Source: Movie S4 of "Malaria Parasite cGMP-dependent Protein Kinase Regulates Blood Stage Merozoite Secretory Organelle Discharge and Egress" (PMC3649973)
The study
The authors use drugs and an inhibitor-resistant mutant to test what the cGMP-dependent protein kinase (PKG) does in Plasmodium falciparum at the end of its cycle inside human red blood cells, when multinucleated schizonts divide (segment) into daughter merozoites.

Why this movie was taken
It is the treated half of a pair. Purified wild-type 3D7 schizonts, about 25% segmented at the start, are filmed with 100 µM zaprinast, a phosphodiesterase inhibitor used with the aim of raising parasite cGMP. Movie S3 shows an identical culture without zaprinast. Single panel, live differential interference contrast (DIC), 100x oil objective, 37°C; no fluorescent marker, grey levels only show relief. One image every 5 s for 30 min (printed clock 00:00:00 to 00:29:57); about 360 distinct images, so many file frames are repeats. Scale bar 10 µm.

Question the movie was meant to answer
Does zaprinast change whether, when and how many schizonts release merozoites over 30 min, compared with the untreated culture?

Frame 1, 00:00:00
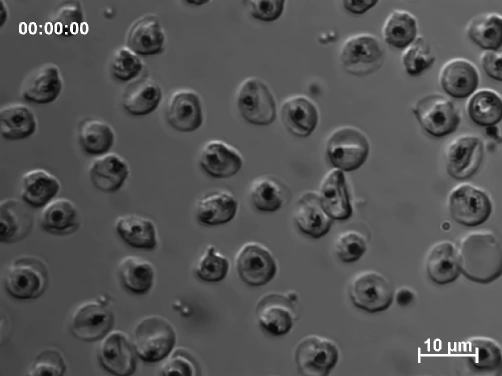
Each infected red cell here holds a late *P. falciparum* parasite nested inside two barriers, the parasitophorous vacuole membrane and the host cell's own membrane and cytoskeleton. A schizont copies its nuclei, then segments into roughly 16 to 32 merozoites around a residual body that keeps the haemozoin, the crystalline waste of haemoglobin digestion. From other work, rising cGMP activates PKG, which promotes calcium release and discharge of the protease SUB1 into the vacuole; proteolysis then helps break both membranes so the merozoites can escape and invade. Zaprinast should block cGMP breakdown and so push PKG on early, which would test whether that signal sets the time of egress and whether unsegmented parasites can respond to it.

At clock zero the population is still largely intact. Nearly every cell carries one compact, dark pigment mass, the mark of a late parasite, and in several a rim of host cytoplasm still surrounds the parasite. Some look lumpy, perhaps with merozoites already formed, while others are smoother and probably younger, though DIC alone cannot stage each one. No schizont is caught bursting. A few clusters of micron-sized bodies lie free, possibly merozoites from earlier ruptures or debris, and one pale, pigment-free cell is probably uninfected or a ghost.

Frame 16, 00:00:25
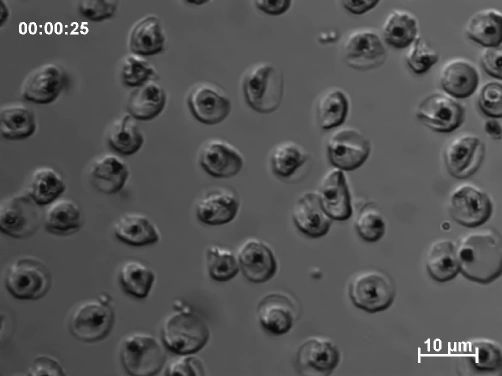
No schizont releases merozoites in these first 25 seconds. The parasites keep their compact pigment and their outlines hold, with no burst of small bodies around any cell. If zaprinast is already raising cGMP, this silence is no evidence against it: in other work, PKG-driven calcium release, SUB1 discharge and proteolysis precede rupture by minutes, and DIC shows none of those steps.

Loosely settled cells drift and roll, so most shape changes are a new view of the same cell. Two compact, lumpy parasites turn within a very faint outer outline, probably the host membrane around haemoglobin-poor cytoplasm. The parasite sits to one side of that space, and the outline is faint from the start, so it gives no sign of a drug response.

The pale cell remains probably uninfected or a ghost: the dark spot now at its edge is most likely the free dark body that was drifting toward it, rather than pigment of its own.

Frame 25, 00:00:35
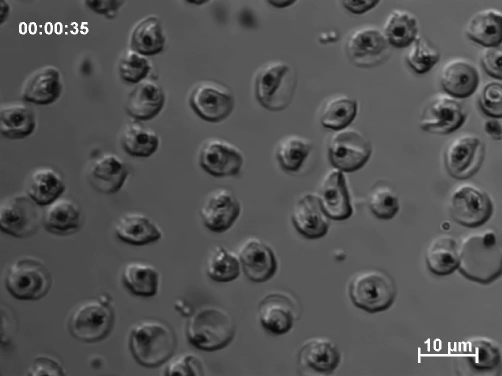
The schizonts remain shut at 35 seconds: none sheds a cluster of merozoites or loses its pigment mass. Several roll or drift within this 10-second step, so their new profiles are mostly new views. One parasite among the central cells now looks lumpier and may already be segmented, but it has turned, so this is no sign of fresh division.

Two details help separate egress from contact. A large schizont has moved away from the small paired bodies that seemed to sit on its edge, so they were free rather than merozoites leaving it. A small, compact parasite is drifting past a wedge-shaped neighbour. The faint short mark between them was already at the wedge-shaped cell's side at clock zero, before the small parasite came near, and it does not move with it, so it is no tether of host membrane joining the two.

The dark spot has moved along the pale cell's rim, staying with it. It could be stuck outside as the cell turned, or be loose pigment inside a ghost, so my earlier reading of a free body is less secure.

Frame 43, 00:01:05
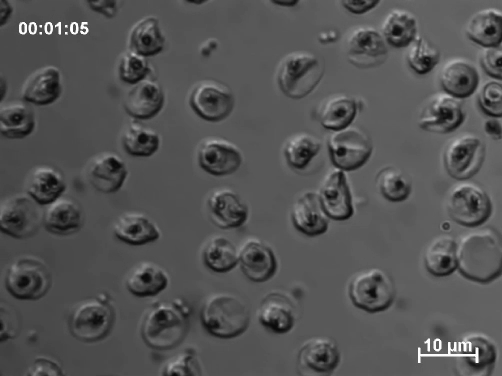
The schizonts still hold their merozoites after a minute of filming: none ruptures, and each tracked parasite keeps its pigment mass and boundary. The small, lumpy parasite touching an oval neighbour is the one to watch. Its uneven, knobbed edge gives way to a rounder outline over about 20 seconds, with the lumps now inside it. In other work schizonts round up shortly before egress as the vacuole swells, so this could be an early step, but the cell may simply have rolled, as several neighbours did.

The free bodies keep drifting. A small cluster comes into focus in open medium with no ruptured cell nearby, so it probably settled there. The paired bodies now lie against a large schizont because that cell moved up to them.

The dark spot leaves the pale cell's rim between 45 and 55 seconds while the cell stays smooth and whole. This favours a loosely attached outside particle, as first suggested, over pigment in a ghost.

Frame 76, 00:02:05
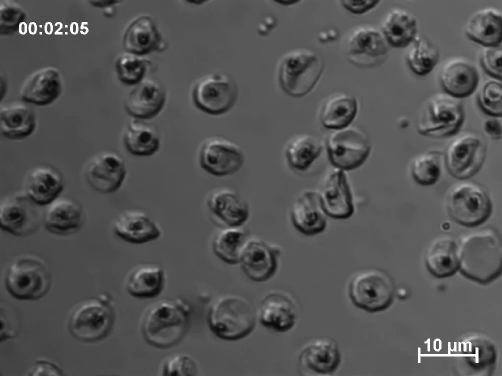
Two minutes in, the schizonts still hold their merozoites: none bursts, and every parasite that can be followed keeps its compact pigment. The vacuole and host membranes are therefore intact enough to confine them, although PKG and SUB1 could already be active without showing in DIC.

The lumpy parasite that had rounded up has slid against its oval neighbour, where its outline is less round. It neither swells further nor ruptures, so rolling now seems likelier than pre-egress rounding.

A single body that had drifted in from open medium passes over the rim of a large schizont by about 1:10, wanders off, then comes to rest beside it by 2:05. The schizont stays whole and the body was never part of it, so this is probably a stray merozoite or debris, not egress. The free cluster drifts without dispersing and then stops, its three or four bodies probably stuck together and lodged on the glass.

A small compact schizont also drifts next to an oval neighbour, its faint off-centre outline still visible, consistent with retained host membrane.

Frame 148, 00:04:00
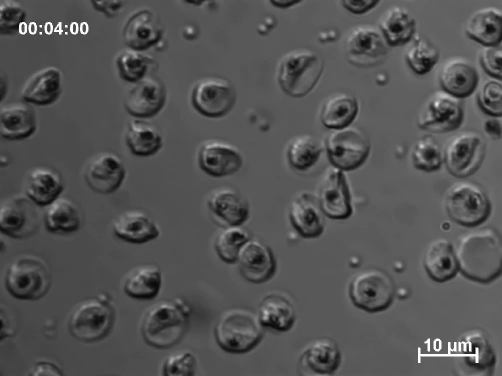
The schizonts still hold their merozoites at four minutes: no tracked cell bursts or loses its pigment. What changes is the medium, where several more micron-sized bodies appear, mostly singly and well apart. Some arrive as dark blurs and later sharpen into bright dots, as expected of particles sinking into focus. They are probably merozoites or debris settling from above; schizonts rupturing outside this view could supply them, so they neither show nor exclude a zaprinast effect.

The oval schizont beside the formerly lumpy parasite loses the knob on its edge by 2:25 and then looks rounder, without swelling further. A free body now lies nearby, so the knob was probably attached from outside. A large round schizont carries its pigment round to a new position as it turns and comes to rest against a lumpy neighbour. On the opposite side of the field, a small parasite now shows a scalloped edge around central pigment, suggesting segmented merozoites around a residual body, though rolling could have exposed this view.

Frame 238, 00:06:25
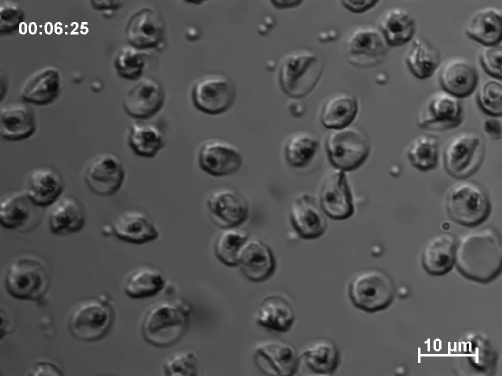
The schizonts stay closed for another two and a half minutes, so no egress is visible in this field by 6:25. The informative cell is the small scalloped parasite: it shifts and turns beside its neighbour, yet shows knobs around central pigment from almost every angle. This weakens my caution that rolling had merely exposed one view. It is probably segmented, with merozoites packed around the residual body, though a crenated host cell could look similar. Its knobs stay together, so something still confines them: finished merozoites alone do not bring release, which in other work also needs PKG-dependent SUB1 discharge.

The large round schizont slides off its lumpy neighbour and comes to rest against another parasite, both cells intact. Two touching central parasites part briefly, then meet again, so they are separate cells in loose contact. More single bodies settle into focus with no ruptured schizont beside them, still pointing to a source outside this view.

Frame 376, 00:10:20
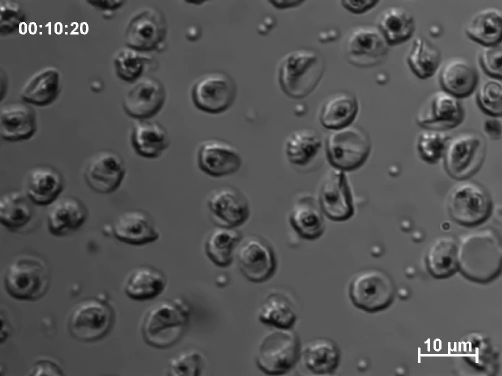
The schizonts still hold their merozoites at 10:20, a third of the way through, and every parasite I can follow keeps its pigment. If zaprinast has raised cGMP, the PKG-to-SUB1 steps, which DIC cannot show, have not yet led to rupture here. Judging a delay or advance needs the untreated culture.

The scalloped parasite keeps its knobs until about 9:00, then slides against its oval neighbour. It now looks more compact, but it has turned and sheds nothing, so its probable merozoites remain confined. A second parasite, beside the column of touching cells, also shows a ridged edge and may be segmented, or have a crenated host cell. Near the lower edge, a schizont seen with a sharp internal fold now shows a broad round face, most likely because it rolled.

The free bodies give a clearer answer: two dark blurs at 8:15 become sharp, separate bodies near the pale cell by 9:00, with no rupture beside them. This supports settling from above.

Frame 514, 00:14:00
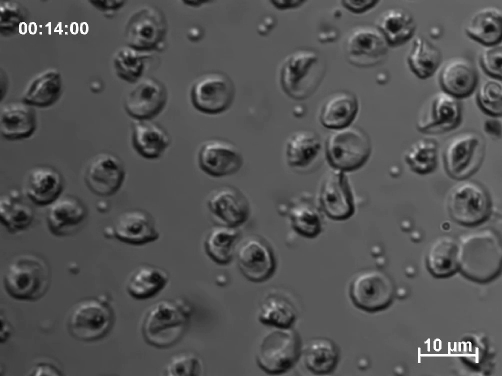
The schizonts stay closed to 14:00, but the host membrane of one begins to change. The parasite beside the teardrop-shaped cell lies inside a smooth, pale outer rim until about 13:00; by 13:15 that rim has broken into a row of small beads, and no crowd of bodies enters the medium. The rim is probably host cell around haemoglobin-poor cytoplasm, so the beading reads best as host membrane crenating or blebbing over the parasite. A few merozoites escaping and clinging there would look similar, but in other work a burst frees most of them within seconds. One body at its edge came from outside: it drifts in through the medium after 12:05 and sticks by 13:05. A lumpy parasite at the far edge of the field also gains small bodies, of uncertain origin.

The scalloped parasite leaves its oval neighbour and, alone, shows knobs ringing central pigment as it turns. This strengthens the case for packed merozoites around a residual body, though a crenated host cell remains possible. Nothing disperses from it, so any finished merozoites are still confined.

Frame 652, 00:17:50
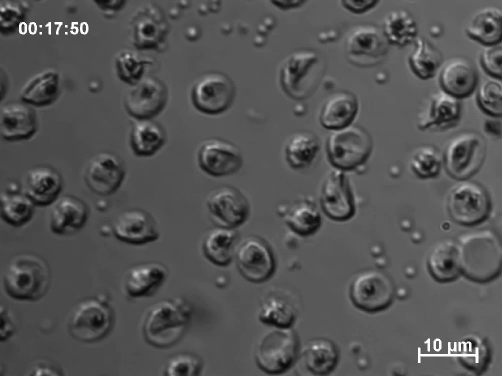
The first credible merozoite release comes at the upper edge of the field. A cell whose lower rim still shows there at 16:55 is gone by 17:10, with a tight group of small bodies in its place, and by 17:50 roughly ten lie scattered around that spot. So many bodies appearing together within 15 seconds fits egress, unlike the single settlers. The rupture itself is out of view, so a zaprinast effect cannot be read from it.

Several intact parasites change at their outer rim. The one nearest that rupture beads along its pale rim from about 17:35, on the side away from the freed bodies, so this is probably host membrane crenating rather than merozoites touching it. The one beside the tailed cell keeps a continuous edge until 14:35 and carries regular points all round by 15:40, which may mean host-cell crenation as readily as segmentation. A third, above the large oval cell, has a flap of host membrane that buckles from about 16:40. The knobbed parasite beside the teardrop cell disperses nothing, so a beaded rim can persist without release, and both readings stay open for the scalloped parasite too.

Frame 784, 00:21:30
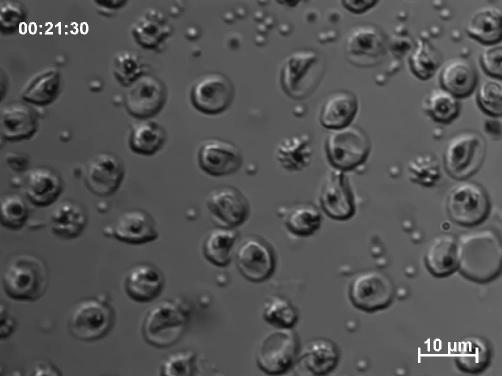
The first merozoite release seen within the field happens beside the tailed cell. The parasite with regular points holds together at 18:30, but by 18:45 it is scattering small bodies, leaving a dark remnant that is probably the residual body with its haemozoin. Its points were therefore probably packed merozoites, since a crenated cell without finished merozoites would not break up this way.

Two others open into rosettes of merozoite-sized bodies without scattering: the ridged one beside the column of touching cells between 20:15 and 20:50, and the small one near the large oval cell, loosening from 19:05. Their membranes have probably ruptured or collapsed while the merozoites stay stuck together, though DIC cannot exclude tightly fitting membrane.

A third change looks like a step toward egress. The parasite above the folded cell, oval until now, becomes a taut sphere between 19:45 and 20:45: its width-to-length ratio rises from about 0.76 to 0.97 while its outline keeps the same area, about 38 µm², so rolling alone is unlikely. In other work the vacuole rounds up without swelling minutes before rupture, and egress inducers trigger that step (PMC11731718). The parasite above the large oval cell also draws in its flap and packs around central pigment by 20:50. Most smooth parasites remain intact; crediting zaprinast with this timing requires the untreated culture.

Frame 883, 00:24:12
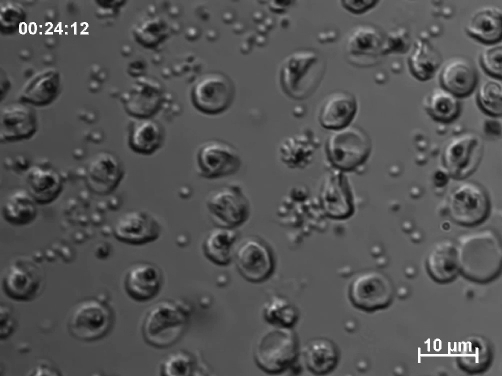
Egress now comes in a cluster: four parasites scatter their merozoites in under three minutes. The one left of the pointed oval cell is smooth-edged and notched at 21:20, a round, lump-filled ball by 21:30 and scattered between 21:50 and 22:00, so it was segmented although its edge showed no knobs. The other three were already knobbed. The one perched on a round schizont loosens from about 22:00 and bursts between 22:45 and 22:56, the rosette near the large oval cell follows between 23:21 and 23:36, and the parasite beside the teardrop cell bursts between 23:47 and 24:12. Most leave a dark lump, probably the residual body with its haemozoin, so the last cell was segmented, and its rim beaded more than ten minutes before release.

The rosette near the large oval cell held together for about two minutes and then scattered, so it was probably still wrapped in collapsed host membrane rather than already open, as I had suggested. Final membrane failure would then be the fast step. The rosette beside the column still does not disperse.

Smooth neighbours stay intact even with merozoites against them, so contact alone does not trigger egress. The clustering fits a shared drug signal, but synchronous maturation could also produce it.

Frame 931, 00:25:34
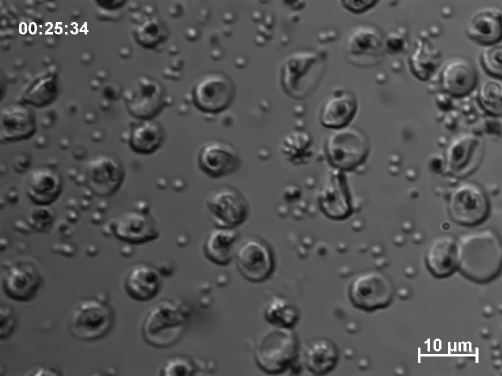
Egress speeds up, with four more parasites releasing merozoites in some 80 seconds, three of them almost together. The compact parasite between the large round cell and the large oval cell, and the lower parasite of the left-hand pair, are both closed at 24:38 and open by 24:48; a parasite at the lower edge bursts between 24:48 and 24:53. The first is the clearest. It has ringed its central pigment for almost four minutes and shows no further change of outline up to 24:38; then its rim collapses and, one image later, a crowd of merozoites surrounds it. In other work the vacuole rounds up minutes before rupture (PMC11731718), and here any rounding was complete well before the membranes failed. The parasite at the lower edge was also smooth and round beforehand, so a smooth edge does not mean an unsegmented parasite.

The lower parasite of the left-hand pair leaves a dark residual body while its partner stays closed, and one in the upper corner is replaced by loose bodies between 25:13 and 25:24. Final membrane failure therefore takes seconds, and the freed merozoites then spread over about a minute.

The rosette beside the column still does not disperse, so its merozoites are probably tethered or wrapped. The cluster suits PKG activating together in mature parasites, but the untreated culture must test zaprinast's role.

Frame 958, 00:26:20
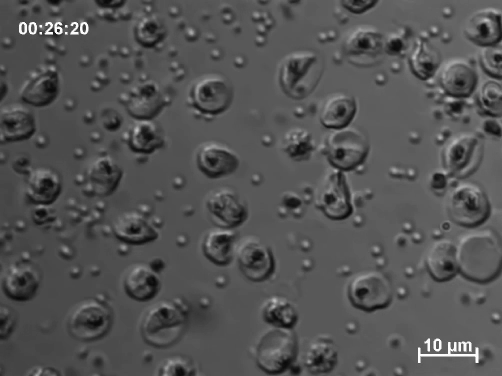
Egress pauses for these 46 seconds: I see no further schizont burst, and the change comes from merozoites already released. The crowd freed between the large round cell and the large oval cell thins between 25:34 and 26:20, leaving a dark clump, probably the residual body with its haemozoin, and a few clinging merozoites. The loose group in the upper corner spreads too. This drift is much slower than the rupture, so currents and Brownian motion probably carry the merozoites once the initial burst is spent.

Several merozoites now dot the rims of smooth parasites, most clearly the round one left of the teardrop-tailed pair. Those hosts stay intact, and nothing shows entry, so this is contact or weak attachment, not invasion.

The rosette beside the column looks more compact around its pigment, probably because it turned, and still holds together. The lumpy parasite at the bottom and its knobbed neighbour also remain closed, the latter showing merozoite-sized lumps more clearly by 26:20, when its smooth rim becomes harder to trace. They are probably segmented, so segmentation does not ensure immediate release. So short a pause cannot show whether the drug response is ending.

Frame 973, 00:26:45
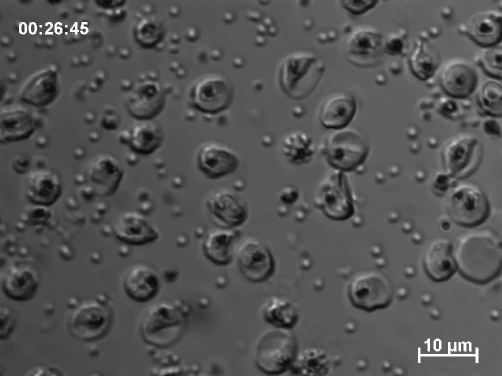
Egress resumes after the brief pause. A parasite cut by the lower edge keeps its domed outline until 26:40, and by 26:45 a loose row of merozoite-sized bodies has replaced it, so its confinement probably failed within one 5-second step.

The knobbed parasite beside the large round cell takes a slower route. Between 26:30 and 26:35 it shifts against that cell and its packed lumps become a looser rosette, which still holds together at 26:45. This supports its being segmented. Its vacuole membrane has perhaps broken while host membrane or adhesion restrains the merozoites, although turning could add to the looser look. The older rosette beside the column still has not dispersed.

Near a residual body on the left, faint thin strands lie among freed merozoites, probably collapsed host membrane. The compact parasite above the ragged, pigmented cell becomes smoother and rounder with more central pigment; this could be pre-egress rounding or a roll. Most smooth parasites stay closed, but smooth-edged ones have already burst in this field, so a smooth edge alone does not mark a parasite as immature.

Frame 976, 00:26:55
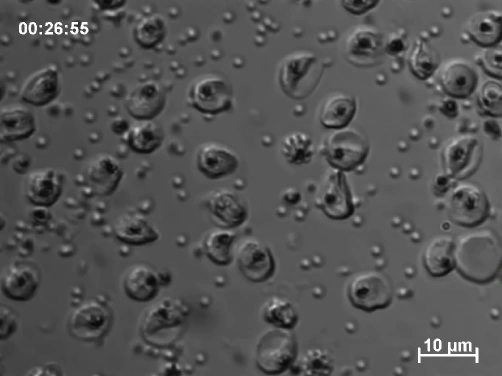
Egress pauses again: no further schizont bursts in these ten seconds, and the latest rupture simply plays out. At the lower edge, where merozoites had just replaced a domed parasite, a dark lump now lies among fewer, more scattered bodies. It is probably the residual body with its haemozoin, which strengthens the reading of egress over settling particles.

Both rosettes still hold together. The younger one, beside the large round cell, shifts slightly away from it as a unit, so its merozoites remain tied to one another by adhesion or leftover membrane rather than being trapped against that neighbour.

Freed merozoites near the cluster of cells opposite the tailed pair thin out around their dark remnant, and others sit on smooth parasites, including the one with the internal fold, whose rim looks bumpier. These hosts stay whole, so this is probably contact. Ten seconds is too short to say whether the wave of release is ending.

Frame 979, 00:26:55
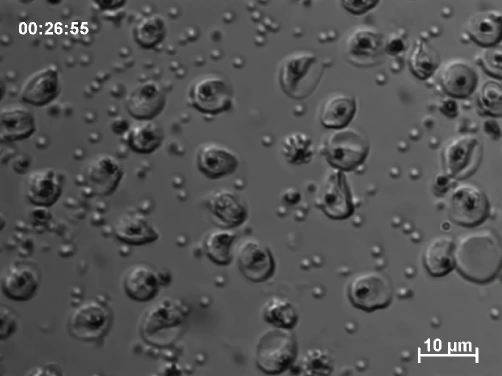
No biological time passes here: the clock still reads 26:55 and this is the same image repeated, so the unchanged schizonts, rosettes and freed merozoites say nothing about whether egress has paused or whether the rosettes' merozoites are still held.

The state it captures still stands. Residual bodies with their dark haemozoin lie among loose merozoites where segmented parasites have ruptured, while smooth parasites, including the column of touching cells, remain whole with single merozoites against some of their rims. Whether release continues has to be judged from the next new image.

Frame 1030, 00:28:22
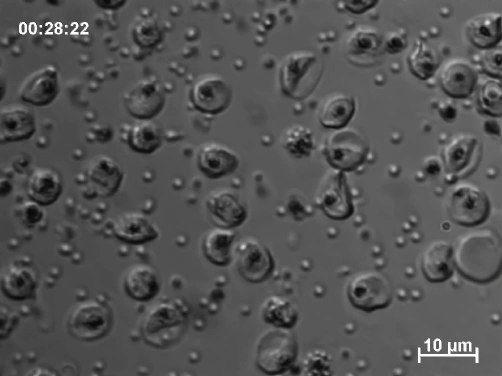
Egress pauses for almost a minute and a half: I see no new rupture, and what changes is the aftermath. Free residual bodies, each a compact ball of haemozoin, are still moving. One that had come to rest on the rim of a small round parasite above the folded cell leaves it for open medium, while another shifts only a couple of micrometres beside the folded oval cell. Their pigment stays compact as most merozoites spread.

Bodies also leave intact parasites. The round one left of the tailed cell loses the dark lumps on its lower rim, and the one with the internal fold becomes smoother and shows its fold again. This supports weak contact over invasion or membrane failure.

Both rosettes hold, the older now for about eight minutes, so its merozoites are probably tethered or still wrapped. The compact parasite suspected of pre-egress rounding gains small bodies around its rim but stays together, so rolling now seems likelier. The taut parasite above the folded cell is also still closed, seven and a half minutes after it rounded up. The wave may be running out of mature schizonts while smooth, probably younger ones stay closed, though zaprinast's role still needs the untreated comparison.

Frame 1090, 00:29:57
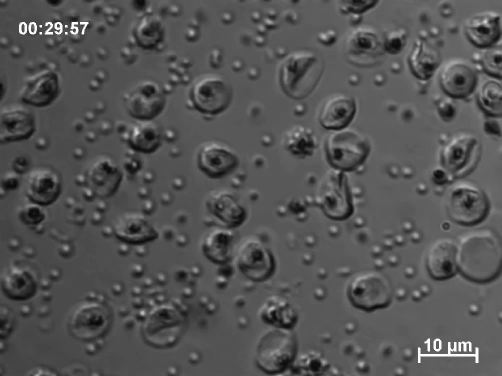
Egress resumes, so the wave had not run out of mature schizonts as I suggested. The small round parasite above the folded cell keeps its taut, round outline at 29:02, about eight minutes after it rounded up, its grainy interior consistent with packed merozoites and its pigment to one side. By 29:12 it is replaced by a crowd of merozoites, with a dark lump, probably the residual body. They spread toward the folded cell, which stays intact. This shows that a ready schizont need not look knobbed: a taut membrane can hide segmentation. It also makes the earlier rounding a likely pre-egress step, since in other work the vacuole rounds up minutes before it breaks (PMC11731718).

The younger rosette beside the large round cell flattens and spreads between 29:27 and 29:57, about three minutes after loosening, so its last tether or wrapping is probably failing. The older rosette still holds after nine minutes.

By the end, about a dozen parasites have released merozoites, nearly all after 18 minutes, while many smooth ones stay closed. That fits delayed PKG-driven egress limited by maturity, but only the untreated culture can show whether zaprinast caused it.

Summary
*P. falciparum* schizonts pack merozoites around a haemozoin-bearing residual body, enclosed by the vacuole membrane and the host cell. In other work, cGMP activates PKG, leading to SUB1 release and breakdown of both barriers; DIC shows only the outcome. For 17 minutes I saw no clear rupture in view, while stray bodies, probably merozoites or debris, settled from above. Meanwhile the rims of several parasites beaded or grew knobs without release. A cell at the upper edge burst just out of view between 16:55 and 17:10, and the first release within the field came at 18:30–18:45. One parasite rounded into a taut sphere at 19:45–20:45. Eight more bursts followed between 21:30 and 25:24, three of them within 15 seconds, then single ruptures at 26:40–26:45 and 29:02–29:12. The final burst took seconds, and merozoites then spread over about a minute. Two other parasites opened into rosettes. By 29:57 residual bodies and loose merozoites filled the medium, while many smooth parasites remained closed.

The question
Zaprinast-treated schizonts release merozoites more often than the untreated ones in Movie S3. Here eleven of about 51 infected cells in view burst, all after 18 minutes, plus one at the upper edge. The untreated field shows two clear ruptures among about 42, near 7:30 and 26:00. The clearest evidence is the contrast between 00:04:00, 00:17:50 and 00:29:57, with ruptures at 18:30–18:45, 24:38–24:53 and 29:02–29:12. So the drug probably raises the number and bunches the timing; one field each is weak proof, and neither movie gives time since drug addition. The proportion is close to the 25% segmented at the start, so zaprinast probably does not override the need for maturity. In other work zaprinast also speeds egress of mature schizonts (PMC11731718). Linking it to PKG here needs inhibitor or resistant-mutant tests.

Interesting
1. Rosettes persist. The one beside the column of touching cells opened by 20:50 and still held at 29:57. Merozoites may be tethered by host membrane or cytoskeleton after the vacuole opens, meaning proteolysis stalled. Persistence is certain; the cause is a guess. Label both membranes and spectrin, and compare rosette frequency without zaprinast.

2. Parasites reach rupture by different routes. Some carry knobs or beads first: about four minutes for the cell that burst at 18:30–18:45, over ten for the one beside the teardrop cell. The one above the folded cell instead became a sphere of unchanged outline area and burst eight minutes later, and a notched one became a ball less than a minute before scattering. Rounding fits the vacuole step known to precede rupture (PMC11731718); knobs could mean the host cell shrank onto merozoites. The difference is clear, its meaning tentative. Film a vacuole marker and haemoglobin loss together.

3. Freed merozoites touch smooth infected cells, but I saw no entry, and some bodies later left. Such hosts may be refractory, or merozoites freed early may be poorly invasive, as reported for such inducers (PMC11731718). Contact is clear; non-invasion is tentative. Add fresh red cells, with and without zaprinast, and count new rings.

